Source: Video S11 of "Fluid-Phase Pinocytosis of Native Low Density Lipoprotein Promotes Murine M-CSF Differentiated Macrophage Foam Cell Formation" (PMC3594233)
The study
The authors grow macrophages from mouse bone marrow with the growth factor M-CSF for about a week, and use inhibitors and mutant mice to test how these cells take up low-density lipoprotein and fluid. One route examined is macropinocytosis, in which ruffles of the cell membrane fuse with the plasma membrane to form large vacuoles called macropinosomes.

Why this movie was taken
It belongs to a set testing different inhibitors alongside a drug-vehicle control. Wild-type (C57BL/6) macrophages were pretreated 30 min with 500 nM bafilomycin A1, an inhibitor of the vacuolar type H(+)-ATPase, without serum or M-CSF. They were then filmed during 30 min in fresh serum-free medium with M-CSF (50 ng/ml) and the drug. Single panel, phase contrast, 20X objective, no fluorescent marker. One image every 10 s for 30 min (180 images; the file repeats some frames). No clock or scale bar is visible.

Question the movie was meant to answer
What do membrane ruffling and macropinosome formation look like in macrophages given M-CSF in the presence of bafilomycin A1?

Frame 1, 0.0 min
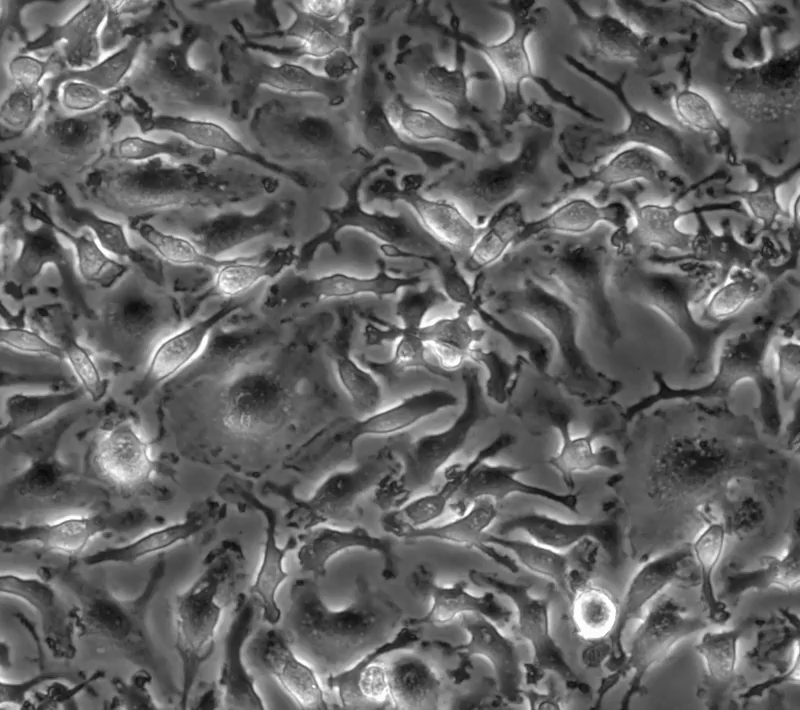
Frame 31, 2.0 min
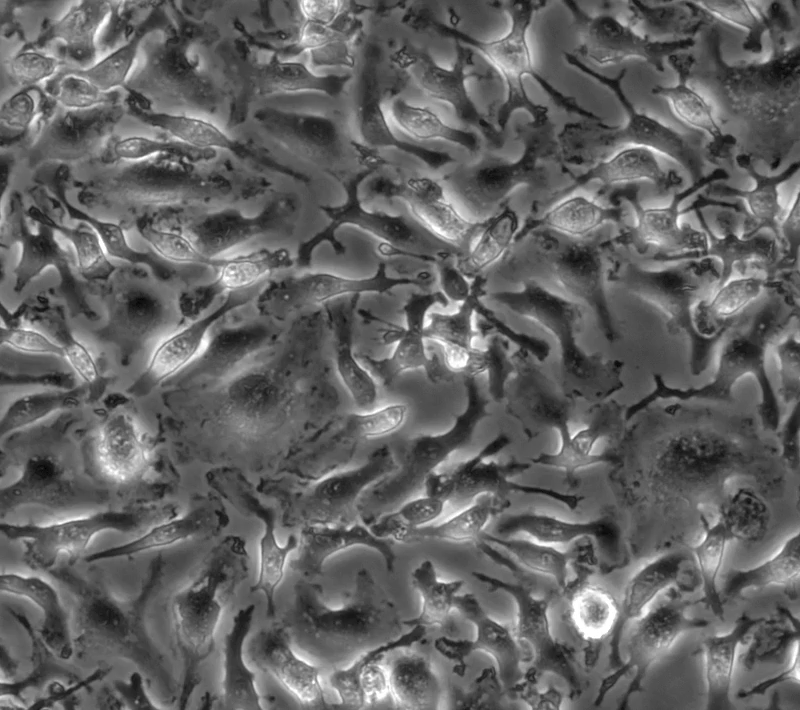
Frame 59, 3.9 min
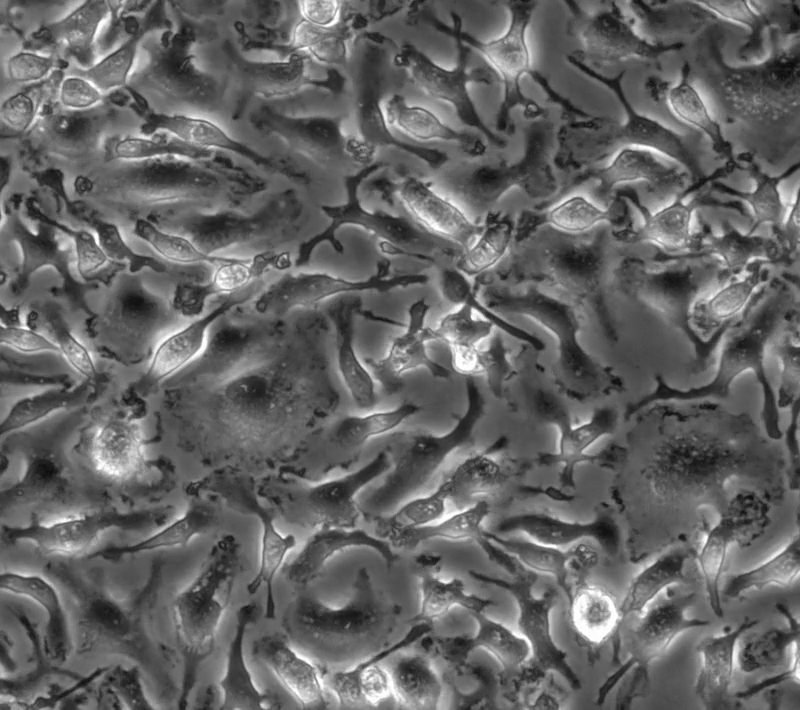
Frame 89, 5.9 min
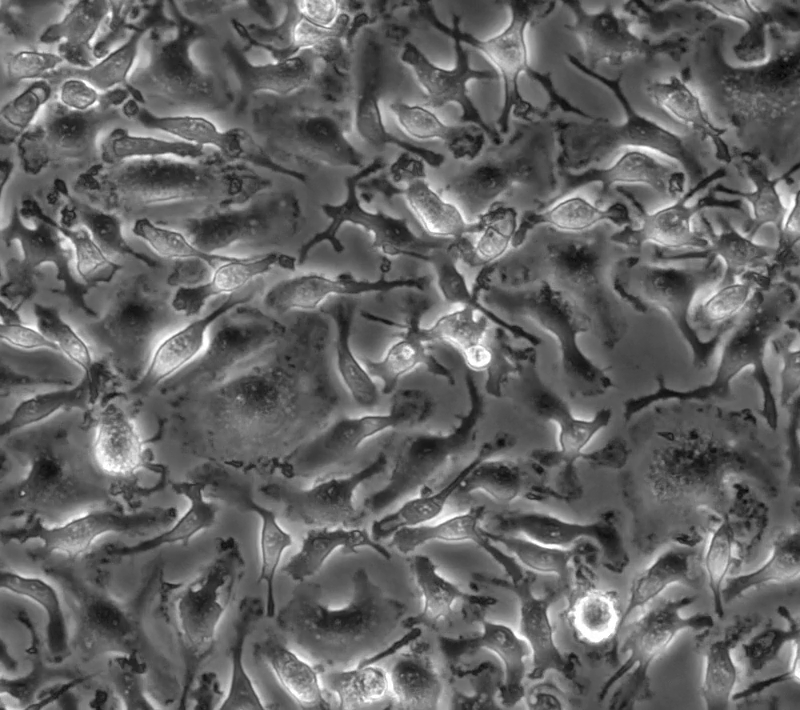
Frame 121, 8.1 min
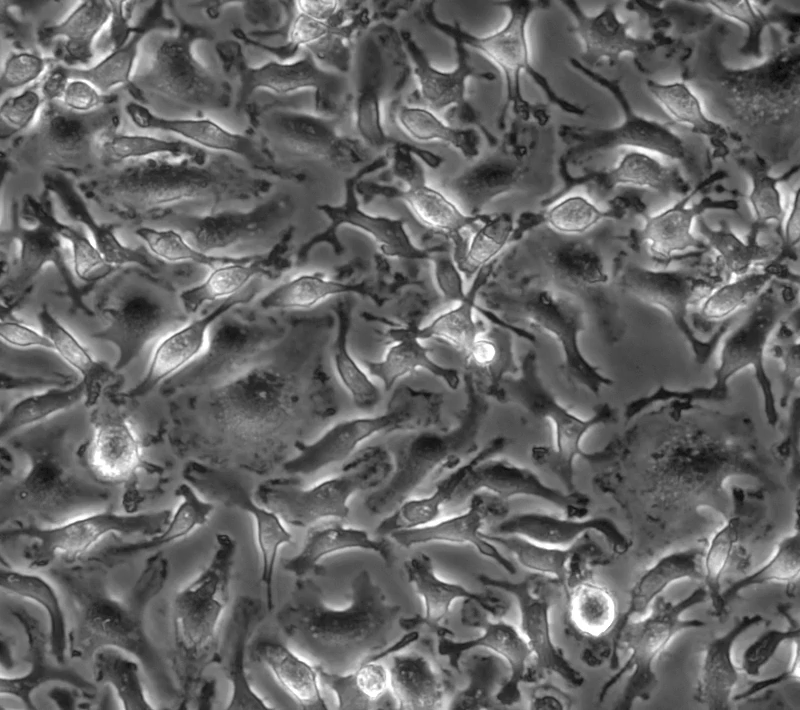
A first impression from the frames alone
Ruffles and loops keep forming in bafilomycin, but almost none leaves a lasting phase-bright vacuole. Seen: dark folds curl into bright-centred loops throughout (for example 10.1, 18-20.6, 24-25, 28-30 min), yet they flatten, break into folds or shrink, and no population of round vacuoles builds up by 30 min. The notes' comparison with the paper's vehicle films points the same way. Established: V-ATPase acidifies endocytic compartments, and blocking it is known to prevent some kinds of vacuole swelling. Inference: the block may act after ruffle closure, at cup sealing, or sealed macropinosomes may form but stay too small or vanish too fast to see. Loss of swelling and failed sealing would look alike in phase contrast. Single fields with different density and contrast limit the comparison.

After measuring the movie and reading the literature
Bafilomycin macrophages ruffle but rarely make vacuoles
In one film of mouse macrophages given the proton-pump blocker bafilomycin, cell-membrane folds keep rising and curling, yet only 4 of 48 long-lasting bright spots checked were clear vacuoles, a loss of macropinocytosis that the source paper already reports.

Whether cups seal cannot be tested in these films; that needs a fluid dye, a membrane dye, several doses and replicate fields. What follows rests on one bafilomycin field.

Macropinocytosis has two visible stages: membrane folds rise and curl, then some close into round bright vacuoles. The first reader saw the first stage go on and the second nearly fail. The pixels agree. Among spots lasting two minutes, 4 of 48 tiles in bafilomycin were clear vacuoles (8 if doubtful ones count), against 18 of 24 in the same-set vehicle, 22 of 24 in another vehicle, 23 of 24 with the Rac1 inhibitor and 14 of 24 with control peptide. Scaled per field that is about 6 against 99-311. Blinding was imperfect, and absent for the same-set vehicle. Automatic counts alone do not show the difference, since halos mimic large spots. Low contrast is not the reason: the control-peptide film is flatter and has many vacuoles.

Ruffling continues, with a median of 278 transient folds per sampled image, like the Rac1-inhibitor and peptide films (288, 289), but below the vehicles (356 and 454). Dynasore falls from 112 to 0. So weaker ruffling may contribute.

I followed few loops. One in bafilomycin shrank to a bright-centred ring and was gone within about 40 s, leaving no vacuole. Another was still changing when the film ended. One in the peptide control became a lasting vacuole. The vanished ring could have reopened, or sealed and collapsed.

Two corrections to the first reader: the lack is present at frame 1, so it arose before filming, and it is not total, as a few small vacuoles persist.

Failure to complete or seal the cup leads at about 40%, as an inference. The paper's 67% fall in LDL uptake supports less retained fluid, though over 6 h. Slower resolution of macropinosomes under bafilomycin argues against rapid shrinkage. But that same study still measured macropinosomes in M-CSF-stimulated mouse macrophages at 100 nM with 10 min pretreatment, so the pump may not be generally needed for closure; dose, time or a side effect may explain the difference.

The source paper already reports the main result: macropinocytosis 'completely inhibited' by bafilomycin, with this field as Figure 7C and a '+' in Table 3. Persisting ruffles are not stated in the passages read. That is a modest addition, so I score it low and as already in the source paper.

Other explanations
1. Sealed macropinosomes form but vanish within seconds (recycling or collapse), about 20%. For: the ring at frames 291-296 is gone about 20-40 s later. Against: bafilomycin partly inhibits macropinosome resolution in these cells, the opposite direction.
2. Sealed macropinosomes stay small or do not swell, about 20%. For: a few small spots persist; 20X, 0.3 NA optics; residual LDL uptake. Against: LDL uptake down 67%.
3. Fewer or weaker ruffles and cups after an hour of drug, about 15%. For: median fold count 39% below S9 and 22% below S5. Against: equal to S12 and S15, which have many vacuoles.
4. Field, density or contrast artefact, about 5%. For: S11 is flatter than S9 (sd 38 v 55), single fields, no per-cell count, and raw detector counts that do not separate. Against: S15 is flatter still (sd 30) and sparse, with many vacuoles.

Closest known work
Nearest: PMC3594233 (opened, source): same film, reports loss of macropinosomes. Left as new: only that ruffling continues in this one field, and that the loss is present from the first frame and not total.
PMC9203271 (opened, bafilomycin passages): M-CSF-stimulated mouse bone-marrow macrophages, 100 nM from 10 min before; macropinosomes still form, are alkalinised and resolve less. Same cells and growth factor, lower dose and shorter exposure, contrary on formation.
PMC9750872 (opened, passages): V-ATPase inhibitor 249C reduces macropinocytosis in KRAS-mutant fibroblasts; other cells and drug; no ruffle result in the passages read.
PMC8203412 (not opened, abstract seen): photoactivated-Rac1 cups that do not close until Rac1 is switched off; different cause.

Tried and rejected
First blob detector too loose (about 119 spots per S11 image) and timed out; stricter versions still took halos and gaps, and their raw counts or large-spot tracks do not separate S11 from controls. Tile scoring replaced them, with limits: some tiles seen before, one S11 tile recognised and scored no, a check not blind. My earlier statements that loops in checks reopened or ended without a vacuole were too strong: one was then followed to its end, the other is cut off by the film's end. No open-PMC abstract found showing ruffling with failed closure under bafilomycin in macrophages.

